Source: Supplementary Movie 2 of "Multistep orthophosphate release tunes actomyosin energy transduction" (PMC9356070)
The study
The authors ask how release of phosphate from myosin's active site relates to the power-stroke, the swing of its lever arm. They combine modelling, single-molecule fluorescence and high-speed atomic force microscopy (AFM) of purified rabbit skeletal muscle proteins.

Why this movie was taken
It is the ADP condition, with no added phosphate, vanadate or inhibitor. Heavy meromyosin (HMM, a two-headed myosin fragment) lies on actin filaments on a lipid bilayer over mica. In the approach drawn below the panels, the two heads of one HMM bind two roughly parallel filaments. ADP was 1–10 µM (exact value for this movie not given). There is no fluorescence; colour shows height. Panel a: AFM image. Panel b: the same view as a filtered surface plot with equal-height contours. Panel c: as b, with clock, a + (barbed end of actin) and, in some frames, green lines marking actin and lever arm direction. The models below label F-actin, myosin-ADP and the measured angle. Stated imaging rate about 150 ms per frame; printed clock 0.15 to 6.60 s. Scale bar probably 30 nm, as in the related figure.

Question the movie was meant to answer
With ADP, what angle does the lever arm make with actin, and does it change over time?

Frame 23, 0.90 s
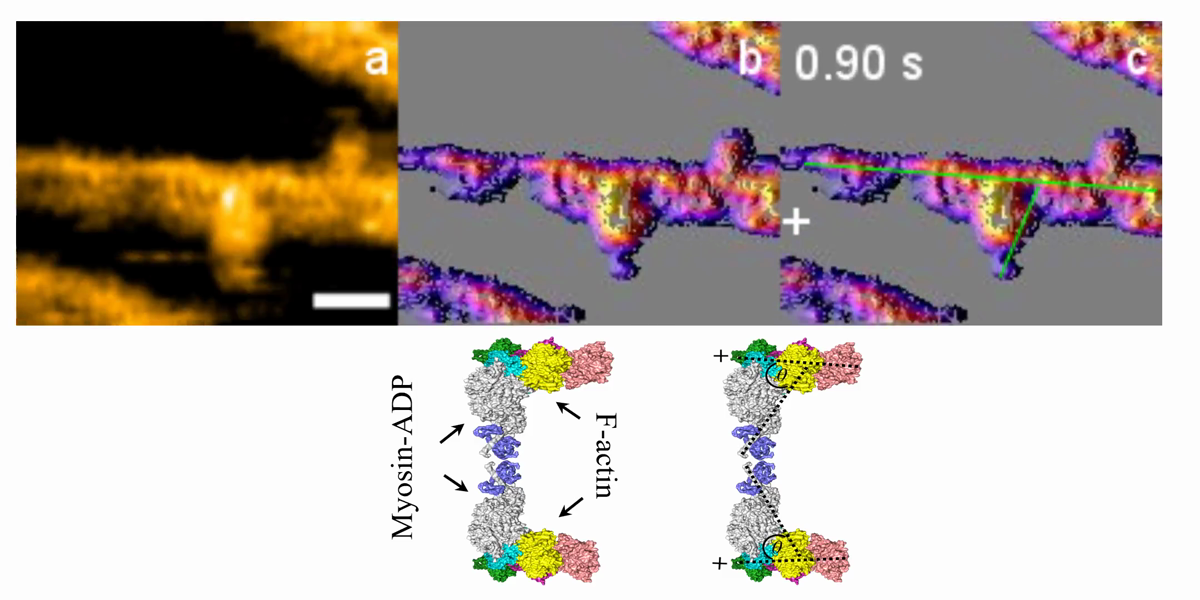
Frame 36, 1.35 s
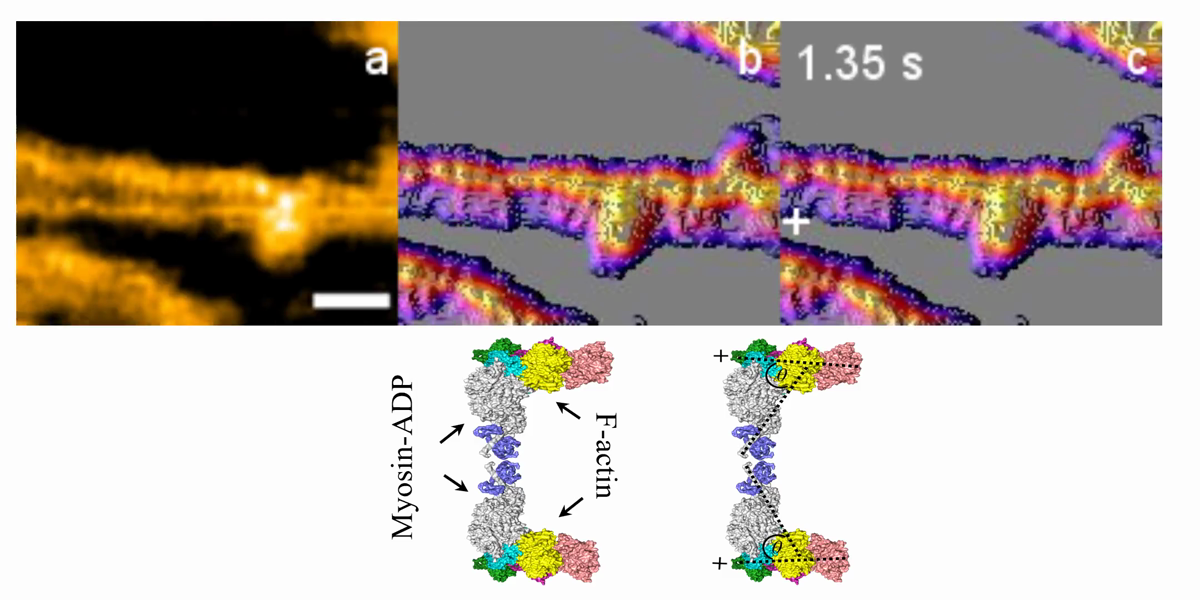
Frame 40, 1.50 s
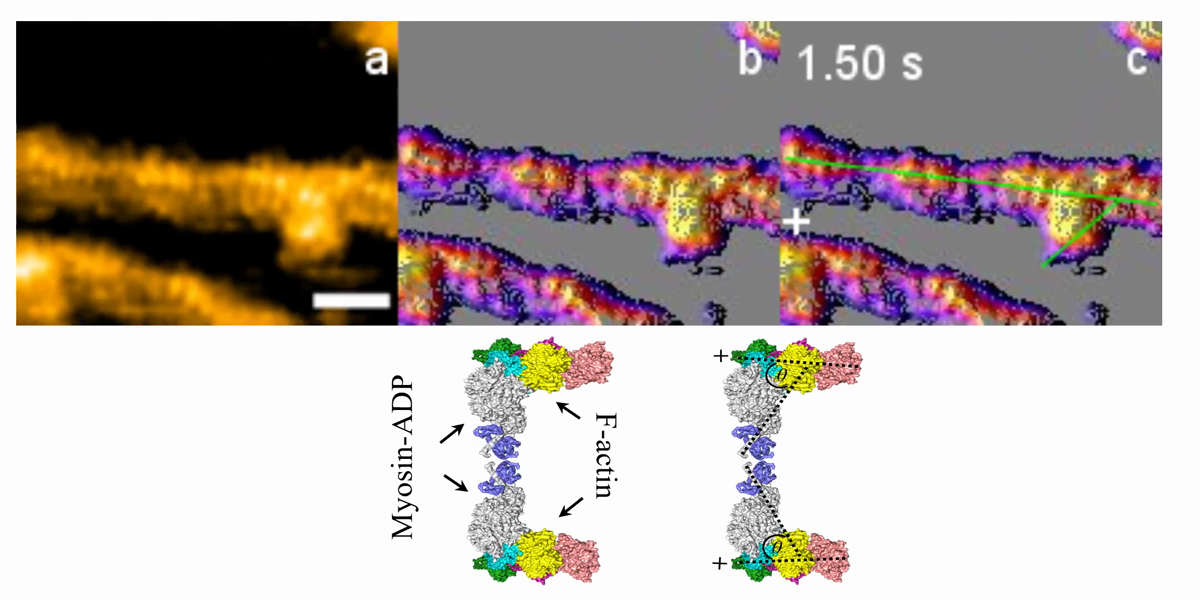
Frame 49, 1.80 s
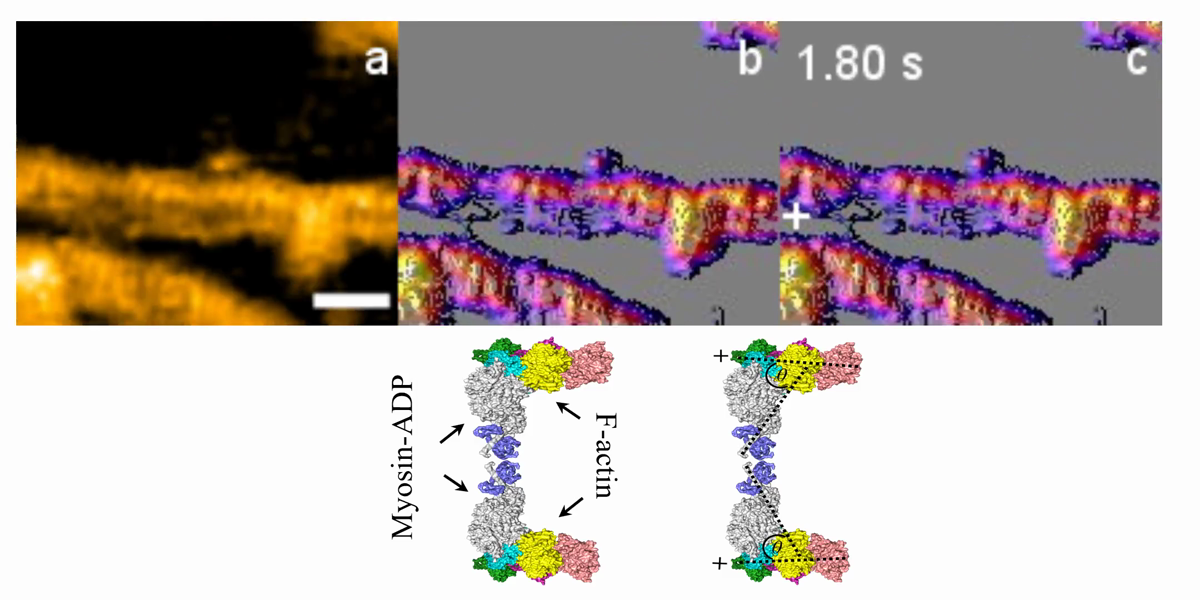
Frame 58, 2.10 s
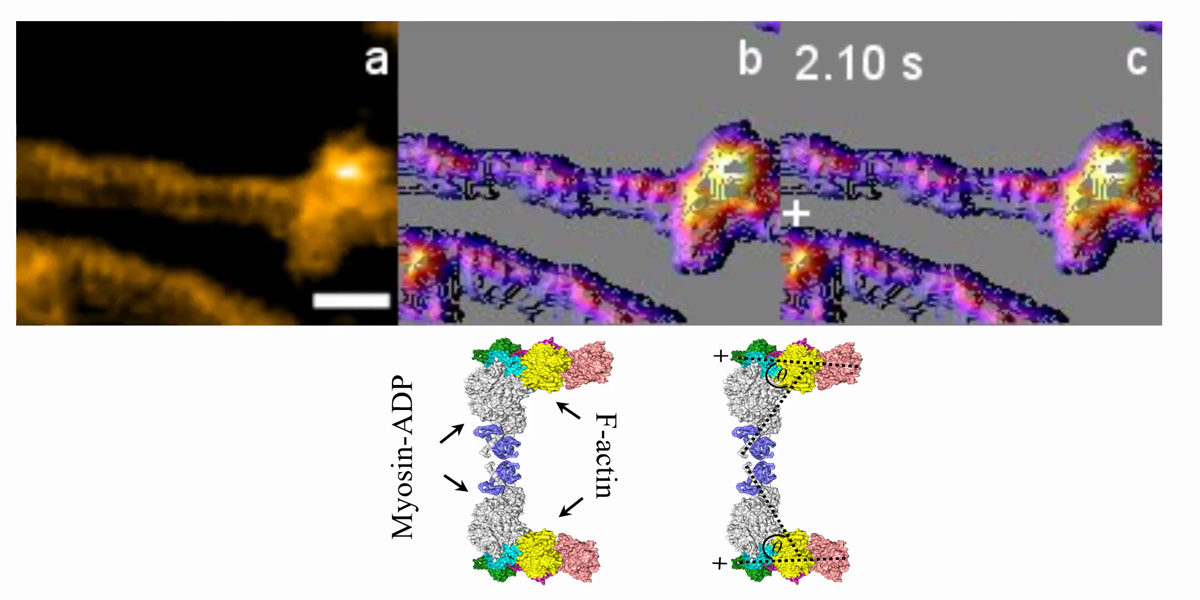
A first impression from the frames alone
Myosin masses that vanish tend to reappear about half an actin repeat away, toward the pointed end. Seen: three times a mass disappears and a similar or larger one appears on the same filament, each time toward the pointed end. By my estimates from the probable 30 nm bar, the shifts are about 43 nm at 0.90 s, about 37 nm on the lower filament between 3.00 and 3.30 s (measured from its persistent tall spot), and about 44 nm at 4.80 s. Known: similar actin sites face the same side about every 36 nm, and muscle myosin normally moves toward the barbed end using ATP, which is not supplied. Inference: heads may detach and rebind with a directional bias. The AFM tip could drag loose heads along its fast-scan axis, which streaks suggest runs nearly along the filament. Alternatively, a bound head may alter actin asymmetrically and make sites on its pointed-end side more attractive. Different molecules could explain every event, and the low bump at 3.00 s lies the other way, so confidence is low.

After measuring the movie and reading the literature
Muscle myosin heads reappear 40 nm along actin
In one AFM movie without added ATP, one of three claimed jumps is clean: a myosin head vanishes and a similar one appears about 42 nm along the same actin filament, but whether it is the same molecule, and whether such jumps prefer one direction, remains untested.

Not tested: molecular identity, scan direction, and polarity bias. No file allows the first two, and only five candidate pairs came from polarity-marked movies.

Heavy meromyosin lies on actin with ADP and no added ATP, so heads should hold tightly and any that let go should rebind where geometry allows. The first reader proposed that vanished masses reappear about 36-44 nm away, always toward the pointed end. One of three events is confirmed.

Between 0.75 and 0.90 s the mass on the central filament goes from 40.7 to 82.9 nm, while three landmarks move 0.4 nm or less. A scan line at 0.90 s is streaked from the vacated site toward the new one, as loose protein near the fast axis could look. The second event is ambiguous: masses on the lower filament at 3.00 and 3.30 s are about 35 nm apart, but the central head blinks out at 3.00 s and returns within 4-5 nm of its site, so different molecules may be involved. The third fails: a modest head is followed by a saturated edge blob four times its area.

After drift correction, upper-side bumps in this movie fall at five positions about 38-42 nm apart over seven episodes, near the known ~36 nm crossover. If only sites facing that way are available, this would explain the hop length. The correction is disputed at two time points, where the central filament's own correlation disagrees with the lower filament, and I did not test the spacing against chance or in other movies.

I count six forward changes against one backward, or two if a gap is bridged. That is not significant, two forward changes coincide with stage jumps, and pointed-end is always image right. Ten panels from five other movies gave 49 rightward and 39 leftward pairs. The detector recovers the 0.90 s event but is noisy: it also gave 16 pairs in the nucleotide-free panel and only 3 in ADP Movie S3.

The authors say that heads on one filament can detach and change position, or be replaced, without measuring it; the figures viewed show angles. Supplementary Figs. 13-19 were read only as legends or passages. The nearest opened work is the myosin V review, with head detachment and rebinding in ADP but no net movement expected. What is left as new is one 42 nm displacement of a skeletal mass. Helical-site rebinding is the likeliest reading (0.65). Labelled heads and a 90 degree scan rotation would decide between hopping, exchange and tip drag.

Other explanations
(a) Different molecules exchanging (about 0.4 for any given event). For: no labels; the paper itself warns a site may be occupied by different molecules. Against for 0.90 s: loss and gain of similar masses in one 150 ms interval. Compatible with helical sites.
(b) Tip drag along the fast axis (about 0.4 as contributor). For: horizontal streaks, one from the vacated site at 0.90 s. Against: 1 backward change; 49:39 in other movies. Scan direction not stated in what I read; untested.
(c) HMM swaps its two heads (about 0.3). For: the bridge to the lower filament is lost by 0.75 s, then the mass moves. Untested.
(d) Bound head makes pointed-end sites more attractive (about 0.05). For: 6 forward, 1-2 backward in this movie. Against: backward change, central head returning to its old site, no replicate; polarity always equals image right here.
(e) Stage drift or cut: rejected for 0.90 s; accounts for most of the 1.35-1.50 s moves; not excluded at 3.00 and 3.60 s.
(f) ATP-driven stepping (below 0.03): direction opposite to muscle myosin, no ATP supplied.

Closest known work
Nearest opened: PMC4256461 (passages): review of HS-AFM of myosin V HMM, same 150 x 75 nm scan at 7 fps; describes 'foot stomp', brief head dissociation and reassociation, also in 1 mM ADP, and argues for no net movement without ATP by detailed balance. Same: heads let go and rebind without ATP turnover. Differs: myosin V staying in about the same place. Left as new: one landmark-registered 42 nm displacement of a skeletal HMM mass in ADP, molecule unidentified.
PMC9356070 (source, passages): says such position changes can happen; gives no distance or direction.
PMC6881340 (opened, passages): muscle myosin II on DNA-origami filaments; weak-binding positions thought to reflect actin helical pitch; backward steps under 10%. Differs: smaller displacements, engineered filaments.
PMC5071871 (opened, passages): HMM clusters on actin; low ATP lets HMM-GFP relocate, binding uniform without ATP. Differs: fluorescence clusters; its no-ATP result does not favour asymmetric attraction.
Search abstracts only: PMC4337605 (cofilin changes actin toward the pointed end), PMC7496922 (HS-AFM tip can disrupt strong binding), PMC10370000 (myosin-5 stride variation).

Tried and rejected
Matching main frames to raw panels of S10, S11 and S12: best correlation 0.73, no match. Axial spectrum to calibrate scale: dominated by a 33 nm broad term, subunit peak at 5.4 nm weak, not used. Pixel pitch: 8.9 px in x and 8.7 in y, uninformative, so the vertical stretch is not shown by it. Kymographs of other movies: dominated by text, bars and stage jumps. Pair detector: one positive control (0.90 s, +44 nm), but false pairs around stage jumps; counts +x:-x are main scene 1 10:5, main second scene 3:4, S3 1:2, S4 0:1, S10 4:2, 6:6, 2:4, S11 panels 2-5 0:0, 17:10, 9:8, 6:5, S12 panel c 4:1. Narrow-window drift of +13 nm at 3.60 s rejected in favour of direct tall-spot tracking (-25 nm), though a central-filament wide search also gives +13 nm.

